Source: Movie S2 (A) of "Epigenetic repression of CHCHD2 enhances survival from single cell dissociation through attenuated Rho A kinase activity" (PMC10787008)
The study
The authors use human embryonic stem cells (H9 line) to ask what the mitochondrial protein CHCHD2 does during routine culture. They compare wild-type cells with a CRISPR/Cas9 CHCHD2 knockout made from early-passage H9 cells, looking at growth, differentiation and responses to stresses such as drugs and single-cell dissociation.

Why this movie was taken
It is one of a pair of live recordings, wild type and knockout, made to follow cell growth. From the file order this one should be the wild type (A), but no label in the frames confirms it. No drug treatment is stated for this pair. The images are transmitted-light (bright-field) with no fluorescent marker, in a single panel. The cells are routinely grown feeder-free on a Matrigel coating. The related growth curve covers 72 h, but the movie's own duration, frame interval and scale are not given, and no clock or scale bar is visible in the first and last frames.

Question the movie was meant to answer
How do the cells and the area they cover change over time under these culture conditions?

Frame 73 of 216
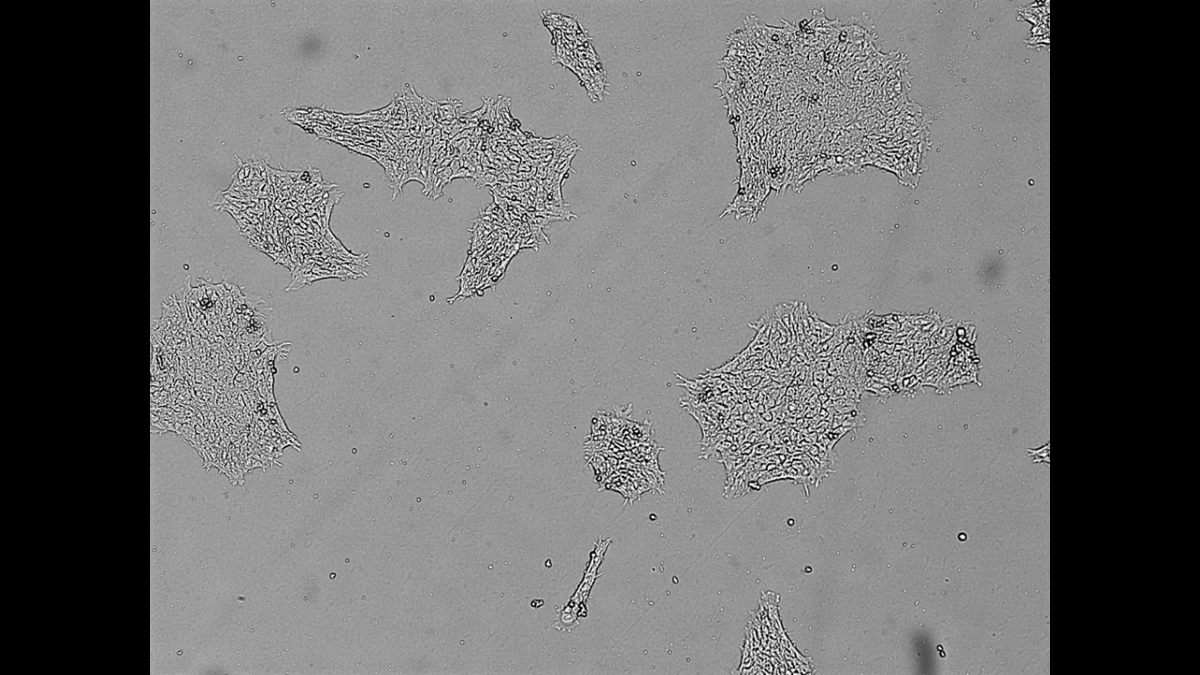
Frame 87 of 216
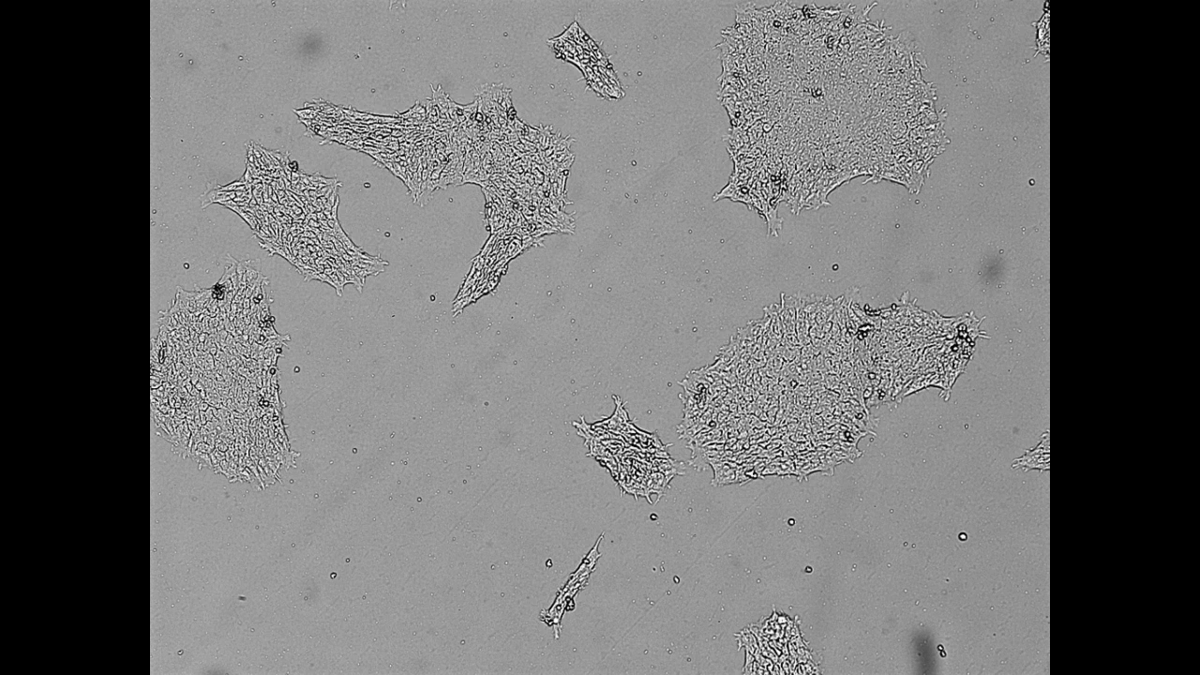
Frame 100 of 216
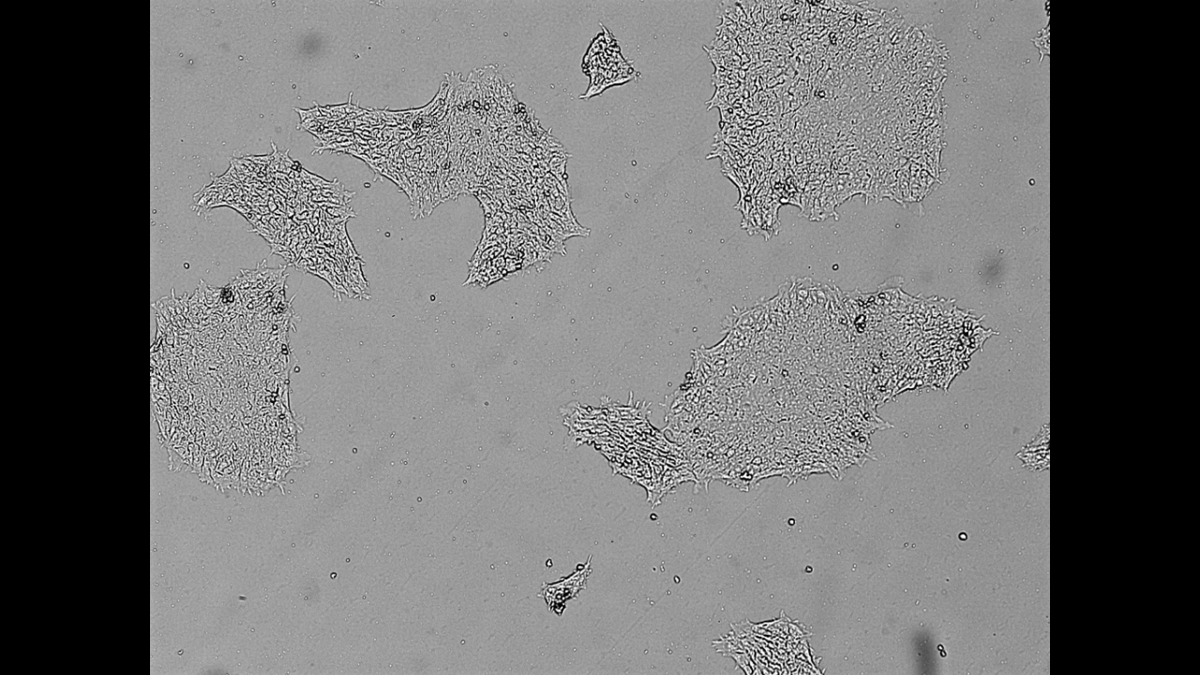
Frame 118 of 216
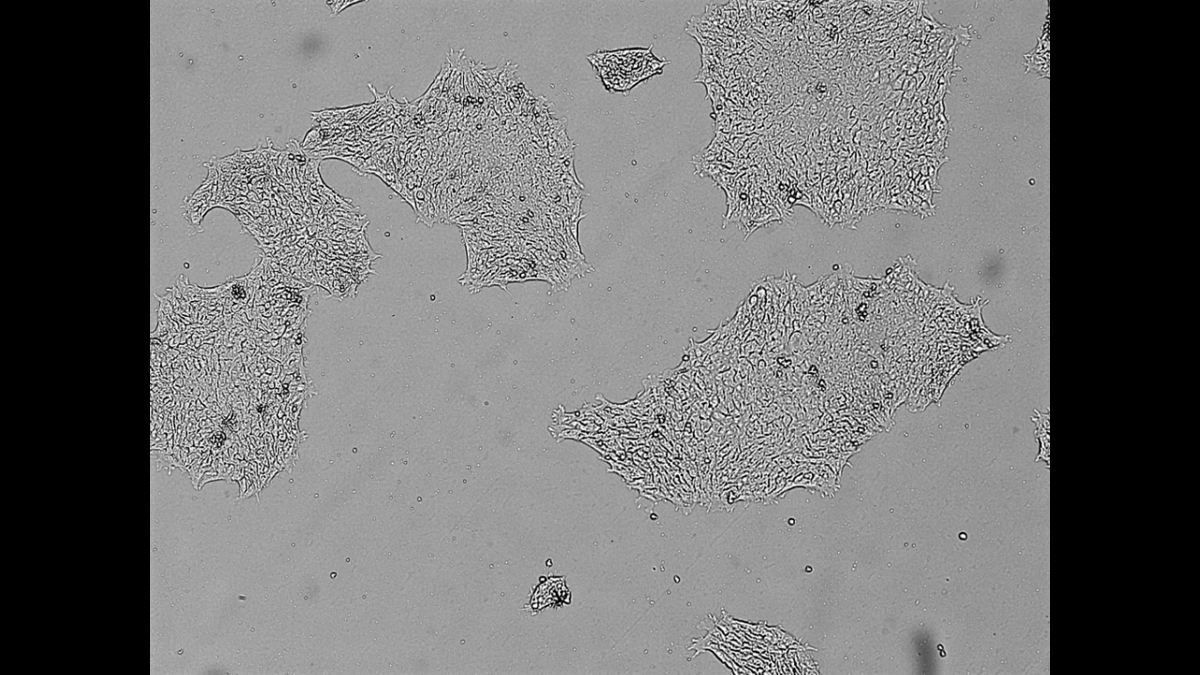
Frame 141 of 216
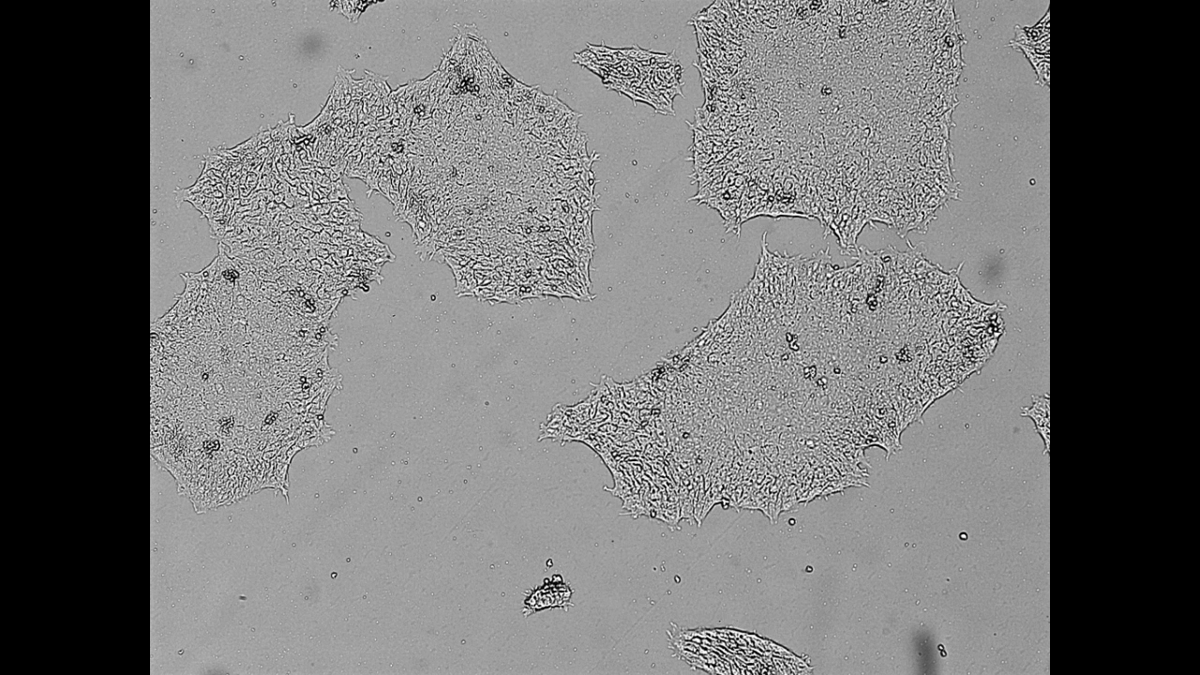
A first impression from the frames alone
The coarse rim behaves like an edge layer of limited depth, so only groups wider than about two rim depths can form a fine-textured centre. Seen: the largest colony shows a fine, low-contrast centre first (about 73-87). The left colony and chain follow by about 100 and the C-shaped sheet by about 141. A coarse band of outlined cells persists along free edges, while narrow arms and small isolated clusters stay coarse throughout. Once a gap seals, the former rim loses its coarse look (155-213). Known: human pluripotent colonies have edge-enriched actin and large edge adhesions. Inference: a free-edge signal, mechanical or diffusible, may reach a fixed number of cells inward, making packing state a function of distance to the nearest edge rather than colony age. The notes describe centre and rim but not this size threshold.

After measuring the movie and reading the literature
Stem cell colonies keep a coarse outer rim
In this movie of growing human stem cell sheets, a coarse-looking band roughly a tenth of a millimetre deep follows the free edges and narrow groups never form a smooth centre, but distance from the edge alone does not set the texture, because wide groups also have to wait and the band's depth varies.

The decisive tests (cell density, height, focus series, staining, micropatterns) cannot be run on this movie, so the cause of the pattern is untested. What follows is what the pixels show.

Human embryonic stem cells grow as flat sheets. Here each sheet carries a coarse band of outlined cells along its free margin, and wide sheets acquire a smooth, low-contrast centre. The first reader proposed a band of limited depth, so that only groups wider than about two depths form a centre.

There are 34 distinct images. In all 5 from frame 155 on, texture peaks 20-30 px from the edge and is near its plateau by 65 px. None of 58 object-images with inner radius below 50 px became fine; 13 of 15 above 80 px did, with a mixed zone between (11 of 26). These are repeated views of a few colonies, and one colony behind several mid-zone crossings is cut by the frame. Former rim ground becomes as fine as old centre over a few images after gaps close.

The interpretation is only partly right. Across 24 object-images depth is 55.5 +/- 10.2 px and unrelated to size, but in the largest colony it ranged from 42 to 83 px, and in the knockout growth movie it fell with size (r = -0.63). Texture at a fixed 50-60 px falls from about 100 to 55 over time and rises again near frame 114. Freshly enclosed rim can still be fully coarse (90.9) when over 65 px deep. Distance explains 46% of patch variance, time 33%, both 55%. Depth appears necessary, not sufficient; slow crowding where cells cannot spread would do as well as an edge signal. Age alone fails, since narrow groups stay coarse. Fixed specks argue against gross focus drift, not against fine drift. The stated order is loose: the left colony smoothed about as early as the largest, the C-shape by frame 91.

In the one wild-type YM155 movie, darkening starts mainly in the outer band and small clusters and moves inward, though the deepest bin was dark early too. This is a lead only.

The source paper uses this movie for growth and plots covered area. The core idea is in print: a size-independent differentiation band, 149 +/- 59 um (PMC4585749), and label-free edge/core classes with a size effect (PMC4991304). The depth here, about 130 um on an inferred scale, lies in that range. What remains new is modest: an untreated, time-resolved case in which the rim disappears after fusion.

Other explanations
1. Local crowding without an edge signal: about 50% as the operative mechanism; compatible with the best explanation. For: dependence on time and local width, lag of newly covered ground. Against: nothing decisive; cells were not counted. 
2. Fixed-range edge signal, texture a function of distance only (the first reader's strict form): about 5%. For: no size trend of depth in the main movie, former rims release. Against: items e, h, i, j and the KO trend. 
3. Colony age only: below 5%. For: time explains 0.33. Against: 0 of 58 narrow object-images became fine at the same culture age, and gradients exist within single images. Starting cell number stays confounded with size. 
4. Focus or optics: about 15%. For: bright-field contrast depends on focus and height, no focus series, all large centres coarsen together at frames 109-129, with specks slightly dimmer (80-85 vs about 90). Against: background 7.0-7.9, specks 79-93 after frame 1, rim stable, specks equally dim at 141-155 when centres are fine. Specks may miss micrometre drift. 
5. Mask or debris bias: below 5%. Late exclusion is 7-9% of colony area, but 23% at frame 1.

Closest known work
PMC4585749 (nearest; opened, passages): hESC colonies given BMP4 form a differentiated edge band of constant width, 149 +/- 59 um, independent of size; colonies under 250 um radius differentiate wholly; undifferentiated edges differ in actin, myosin and traction. Same: edge layer of limited depth and size threshold. Left as new here: untreated growth, live bright-field texture, and loss of the rim after fusion. 
PMC4991304 (opened, passages): label-free imaging classes edge, core periphery and dense core; small colonies become nearly all edge under differentiation, large ones keep a core; edge coverage rises with rarer feeding. Differs: no distance profile. 
PMC10064534 (opened, passages): edge actomyosin differs from centre in hiPSC colonies; but edges against a ring barrier are denser, not sparser. 
PMC6802214 (abstract only): actin ring and cornerstone adhesions. 
PMC6532689 (abstract only): YM155 kills hPSCs; no position effect in the abstract.

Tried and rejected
First segmentation marked the whole field. First debris mask removed coarse cells (88% of colony area at frame 1); threshold raised. First YM155 mask covered 62% of the field; a tighter one, about 42%, gave a check. Distance-only collapse tested and rejected. Focus drift tested with specks and background: no matching change, micrometre drift not excluded. The joint coarsening of centres at 109-129 is unexplained; feeding or focus are guesses. Corrected on re-reading: the lowest narrow value is 91 (10th percentile 97), and constant depth is not supported within one colony over time or in the KO movie.

